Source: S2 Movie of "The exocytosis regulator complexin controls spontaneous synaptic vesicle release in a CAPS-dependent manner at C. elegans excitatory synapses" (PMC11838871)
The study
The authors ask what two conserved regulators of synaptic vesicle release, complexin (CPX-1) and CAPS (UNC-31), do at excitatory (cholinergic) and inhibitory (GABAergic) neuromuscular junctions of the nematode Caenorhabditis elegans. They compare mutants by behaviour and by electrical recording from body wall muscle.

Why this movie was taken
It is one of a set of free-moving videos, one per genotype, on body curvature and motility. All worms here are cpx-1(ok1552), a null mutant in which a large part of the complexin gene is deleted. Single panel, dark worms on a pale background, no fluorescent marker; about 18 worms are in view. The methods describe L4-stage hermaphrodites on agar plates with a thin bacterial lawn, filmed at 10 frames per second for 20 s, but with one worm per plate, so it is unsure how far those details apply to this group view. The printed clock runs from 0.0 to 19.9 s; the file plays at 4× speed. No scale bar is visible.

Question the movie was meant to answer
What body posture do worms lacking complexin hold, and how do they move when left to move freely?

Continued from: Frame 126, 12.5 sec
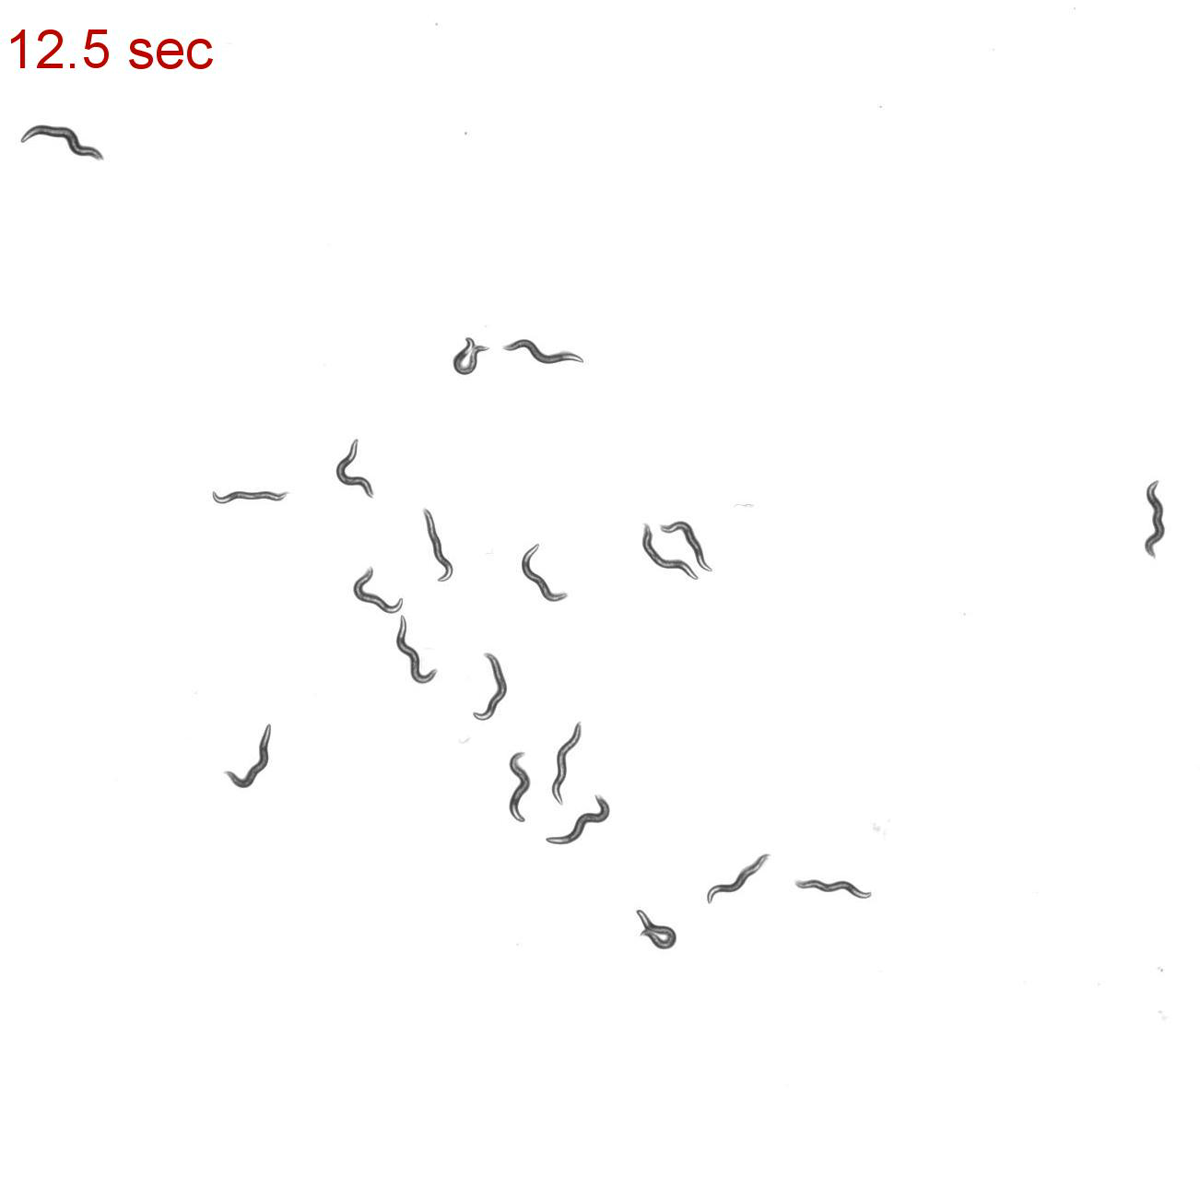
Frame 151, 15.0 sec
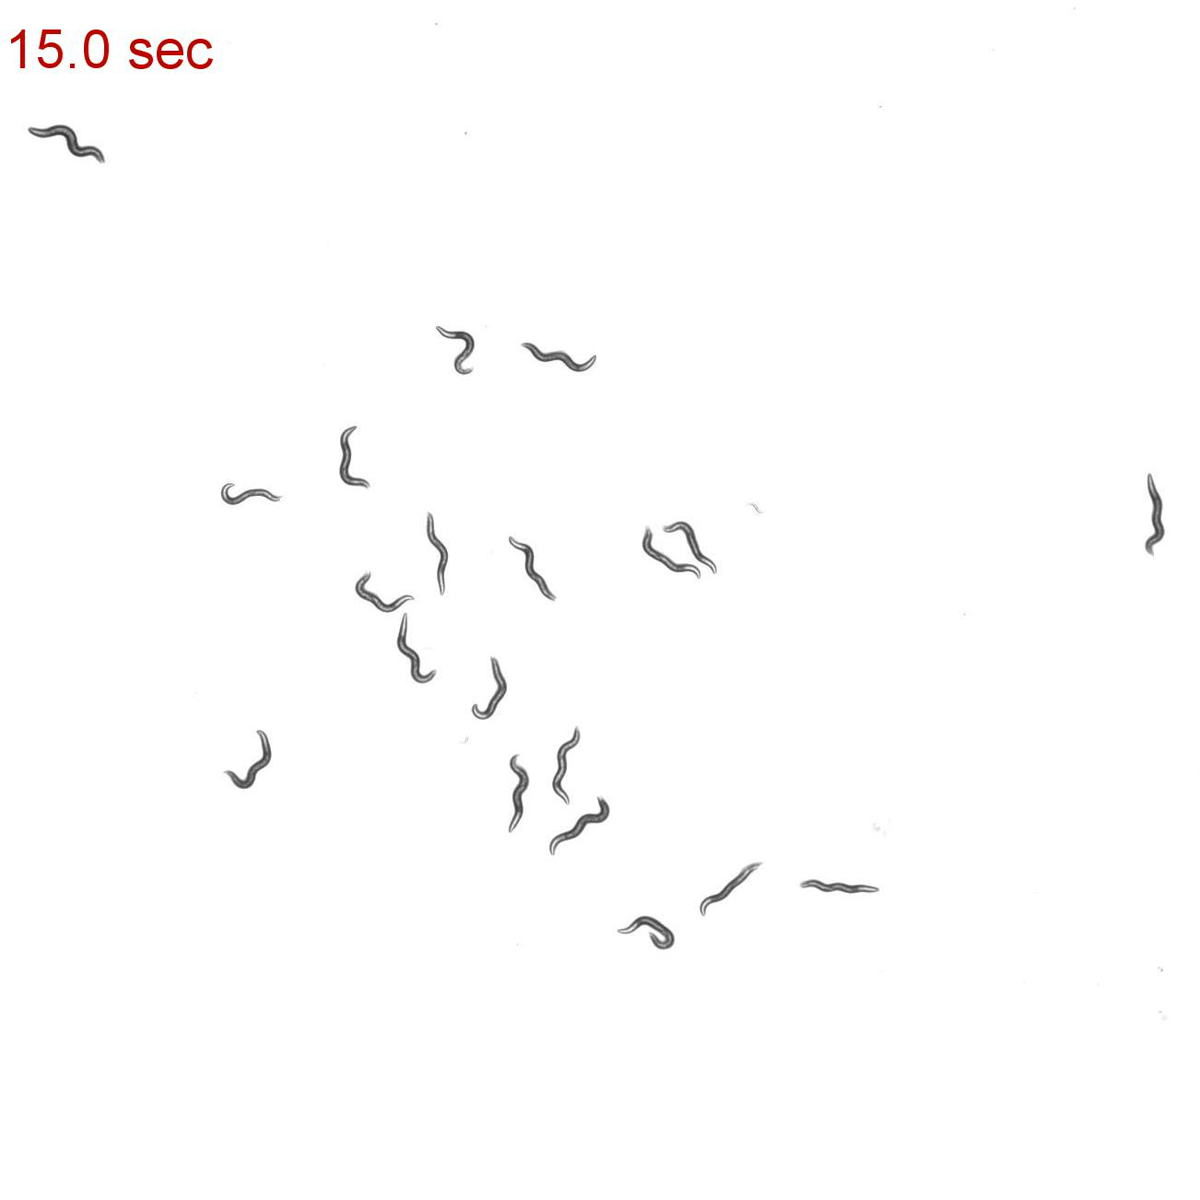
The worm that stayed coiled longest can reverse its contraction and leave the coil. From about 13 s one end pushes out of the loop and then bends to the opposite side, while the loop opens behind it; by 15 s the worm is an open S. Excitation has therefore shifted to muscle across the body, so even a coil that probably lasted about 13 s was not a permanent spasm. The long hold could still reflect raised muscle tone, or simply a paused turn. The lower ring also unwinds to a hook, as a worm leaving a turn would.

In the worm just below the upper coil, the deep mid-body bend stays nearly in place on the agar as the body slides forward, leaving it near the tail. Alternation is thus travelling head to tail. Yet the best advance is still about a quarter of a body length, and several worms move only a tip. The coordination works without complexin, but its output is weak or intermittent; dwelling on food remains possible.

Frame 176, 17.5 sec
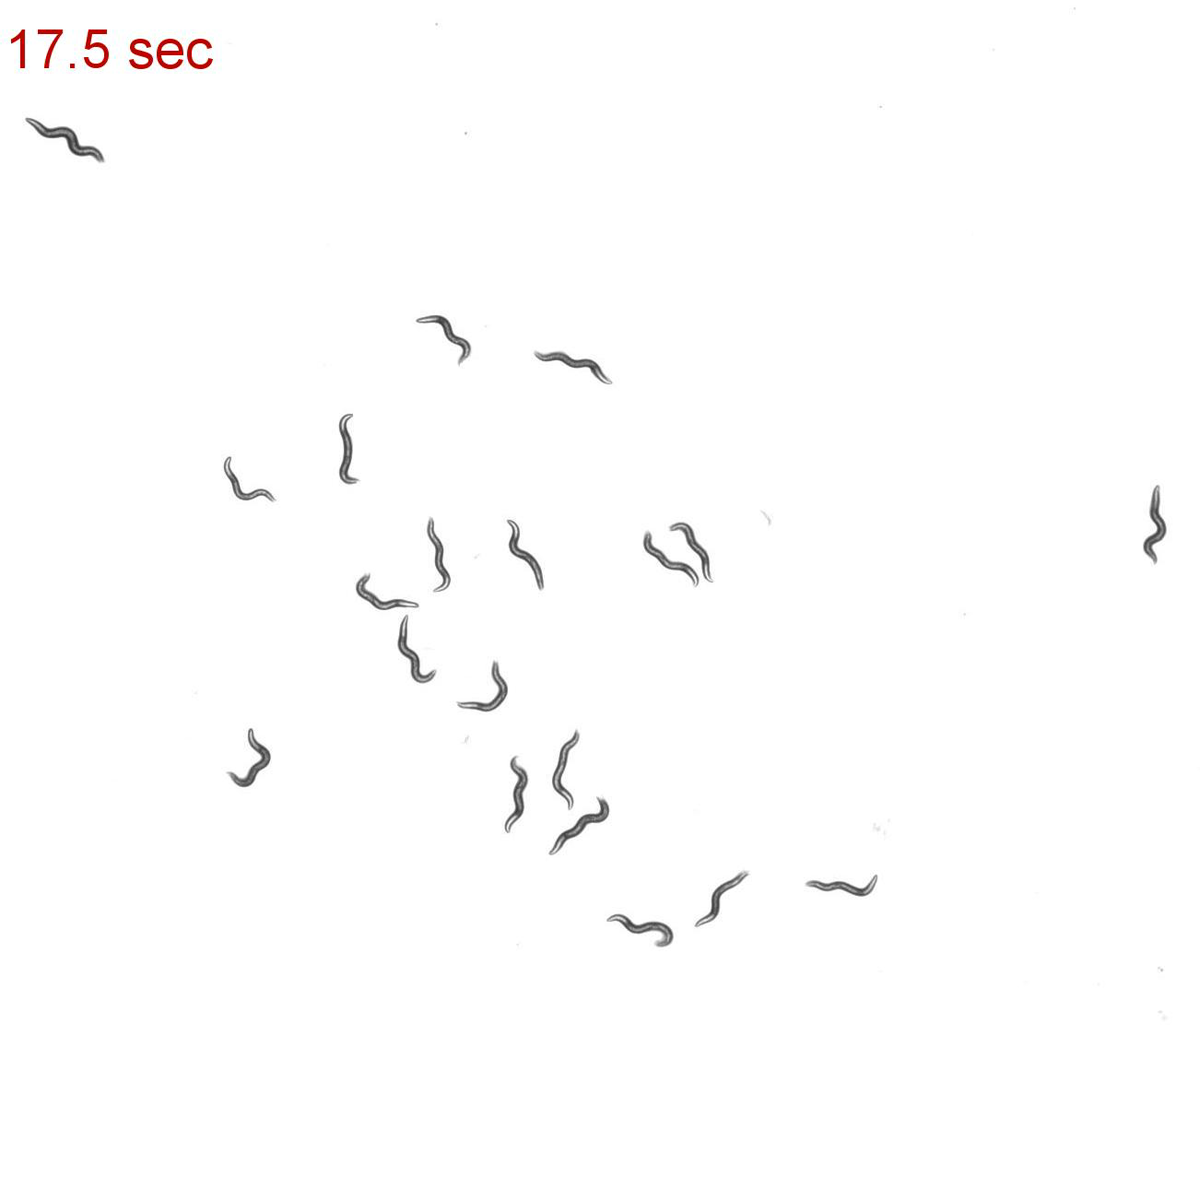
The worm that held the longest coil has now resumed travelling bends. Its head straightens, hooks one way by about 16.2 s and swings out again by 17.1 s, while the deep bend behind it relaxes and the body advances about a quarter of its length. Motor neurons are therefore again alternating excitation between the two sides, which weakens the case for lasting spasm. In the former lower ring, the remaining hook stays near the same place as the body slides forward, leaving it close to the tail. No worm is closed into a ring now.

The circuit can also run the wave the other way: the worm alone at the edge of the field, which had been creeping head first, backs up by roughly a tenth of a body length from about 16 s. This small reversal suggests the command for backward movement still reaches the muscle.

Two hooked worms also relax, by about 16.7 s, but into L or J shapes: the head swings out while the rest of the body moves little. In such animals activity reaches the muscle yet produces little propulsion. Several others shift only their heads. Weakened evoked release without complexin could explain this intermittent drive, but so could dwelling; only comparison with wild type would separate them.

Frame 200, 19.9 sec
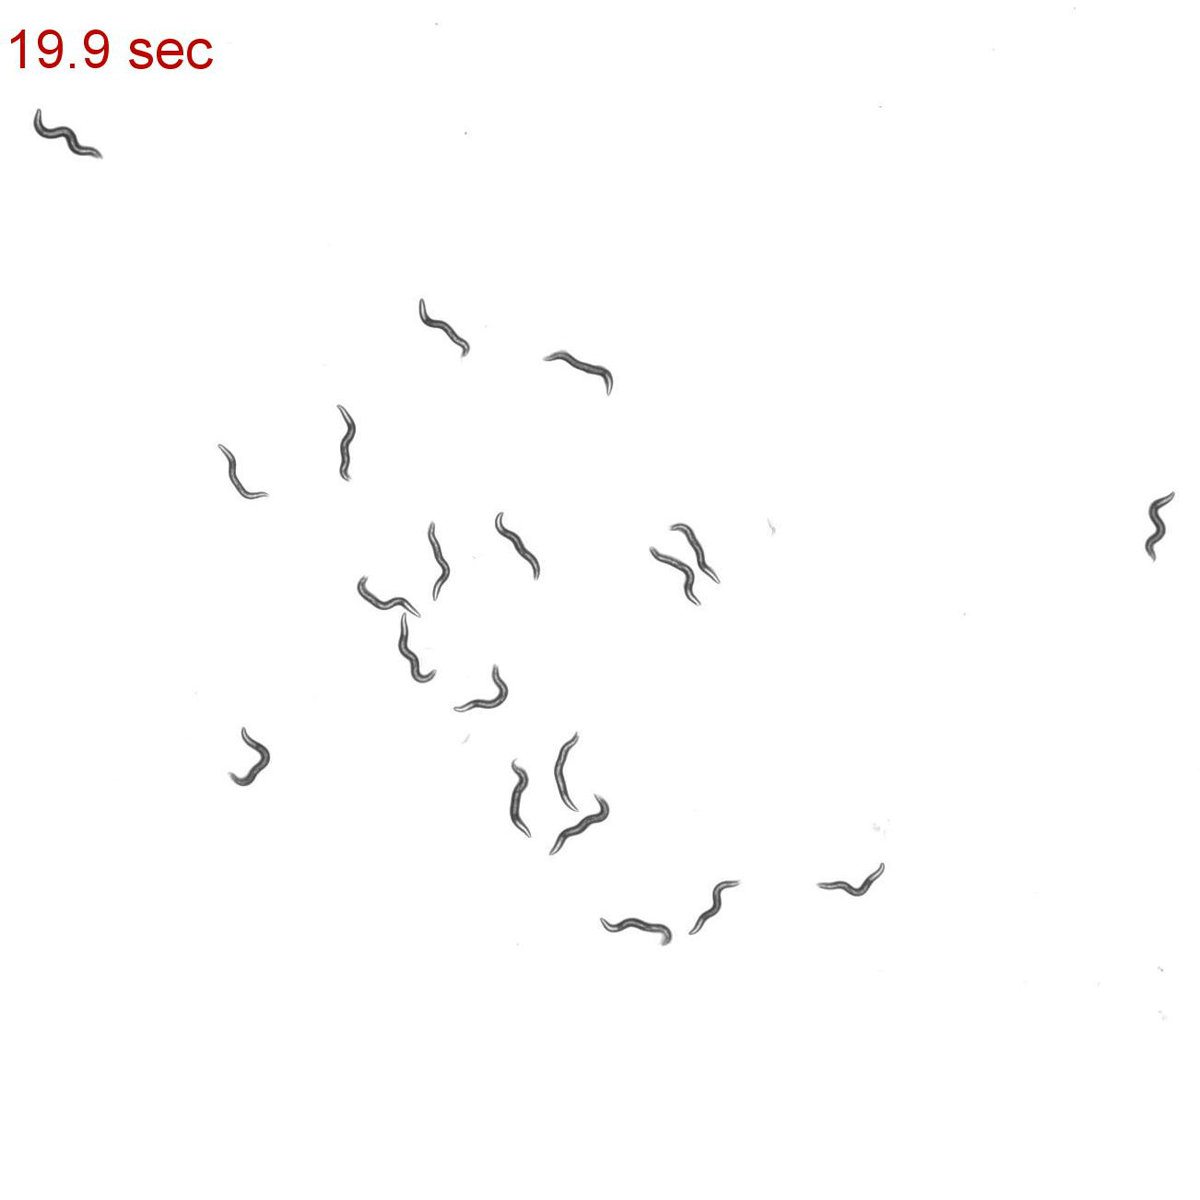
Without complexin, the motor circuit still alternates excitation between the two sides, but mostly in the head. In the worm at the far left of the lower group, the head curls inward into a C by about 18.5 s and swings back by 19.9 s, while the rest keeps its bend and place. The worm isolated in the far corner also bends mainly its head. So the muscle there contracts and relaxes within about 2 s, but the alternation does not visibly reach the rest of the body.

In a few others it does travel: one of the close pair swings its head across and slides forward about a fifth of a body length. At least two worms barely change.

Over 20 s the head reverses its bend about 0.45 times per second on average, the mid-body about 0.2 and the tail about 0.1, so most head bends never reach the tail. These mutants hold bent postures, sometimes tightly coiled, but all closed loops reopened, and most worms ended less than one body length from where they began. That fits raised tone with weak evoked release, yet posture cannot separate cholinergic from GABAergic defects; muscle recordings are needed.

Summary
Motor neurons bend the worm by exciting muscle on one side while GABAergic neurons relax the other. Passing this alternation along the body drives crawling. Known work says losing complexin raises transmitter leak and weakens calcium-triggered release (PMC5445133, PMC13252612); the movie shows only the muscle output.

At 0 s most mutants hold bends, many of them deep. Two lie curled together; one crawls out and is free by about 9 s. The other stays coiled, opens between about 13 and 14 s, and then crawls. Two other worms close into rings (by about 1.7 and 8.8 s) and reopen within several seconds, head first, as in turns. One worm backs up briefly from about 16 s. By 19.9 s no ring remains and several bends are shallower.

The heads keep swinging, but few of these bends pass down the body: on average the head reverses its bend about 0.45 times per second and the tail about 0.1. Crawling averages about 0.03 body lengths per second. The two farthest travellers end about 1.5 body lengths away, a few others 0.8 to 0.95, and the slowest about 0.15. The circuit works, but its propulsion is weak and uneven.

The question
Worms lacking complexin hold bent postures, from shallow waves to hooks and occasional closed loops (0, 5 and 10 s), and none is permanently coiled or paralysed. They move slowly, mostly head first, and swing the head more than they pass bends backward. The 15 and 19.9 s frames show that the longest coil is reversible.

The study's companion wild-type movie gives the comparison. Its worms crawl at about 0.11 body lengths per second, and head, mid-body and tail all reverse at nearly the same rate (0.55 to 0.6 per second), as expected when each head bend reaches the tail. Average bending is similar, about 3.7 radians per body length in both, but the mutants' sharpest bends are deeper (95th percentile about 8.2 against 6.6), and no separate wild-type worm closes into a ring. The mutant defect is therefore slow, poorly propagated movement with some bends held too deep. The wild-type worms are fewer (11) and appear larger, and food conditions are not shown.

The movie cannot say whether cholinergic or GABAergic release is responsible. Elsewhere, worms lacking GABA transmission still undulate, but slowly (PMC7986531), so slowness alone does not point to one synapse.

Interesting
1. *A bend held at the tail.* Two worms in the central and lower groups keep a tail hook in all five frames while the head moves. Posterior muscle may receive poorly alternating drive, or the worms may simply not advance enough to pull the tail through. The observation is firm, the cause uncertain. Calcium imaging along the muscle would test it.

2. *Heads uncoupled from bodies.* Head bends outnumber tail bends about four to one here and match them in wild type. Head and body can generate separate rhythms, with cholinergic motor neurons in the mid-body as one source (PMC5780042), so weak release there may fail to relay the head's rhythm. Dwelling could also give head swings without crawling, although the slowest wild-type worms show no such large gap. Confidence is moderate. Restoring complexin only in cholinergic or only in GABAergic neurons, and filming with and without food, would test it.

3. *Coiling and contact.* The longest coil began against another worm and outlasted the contact by about 5 s. Touch may start a turn that the mutant ends slowly, or the contact may be chance. Confidence is low, from one animal. Controlled touch on isolated worms, beside wild type, would test it.

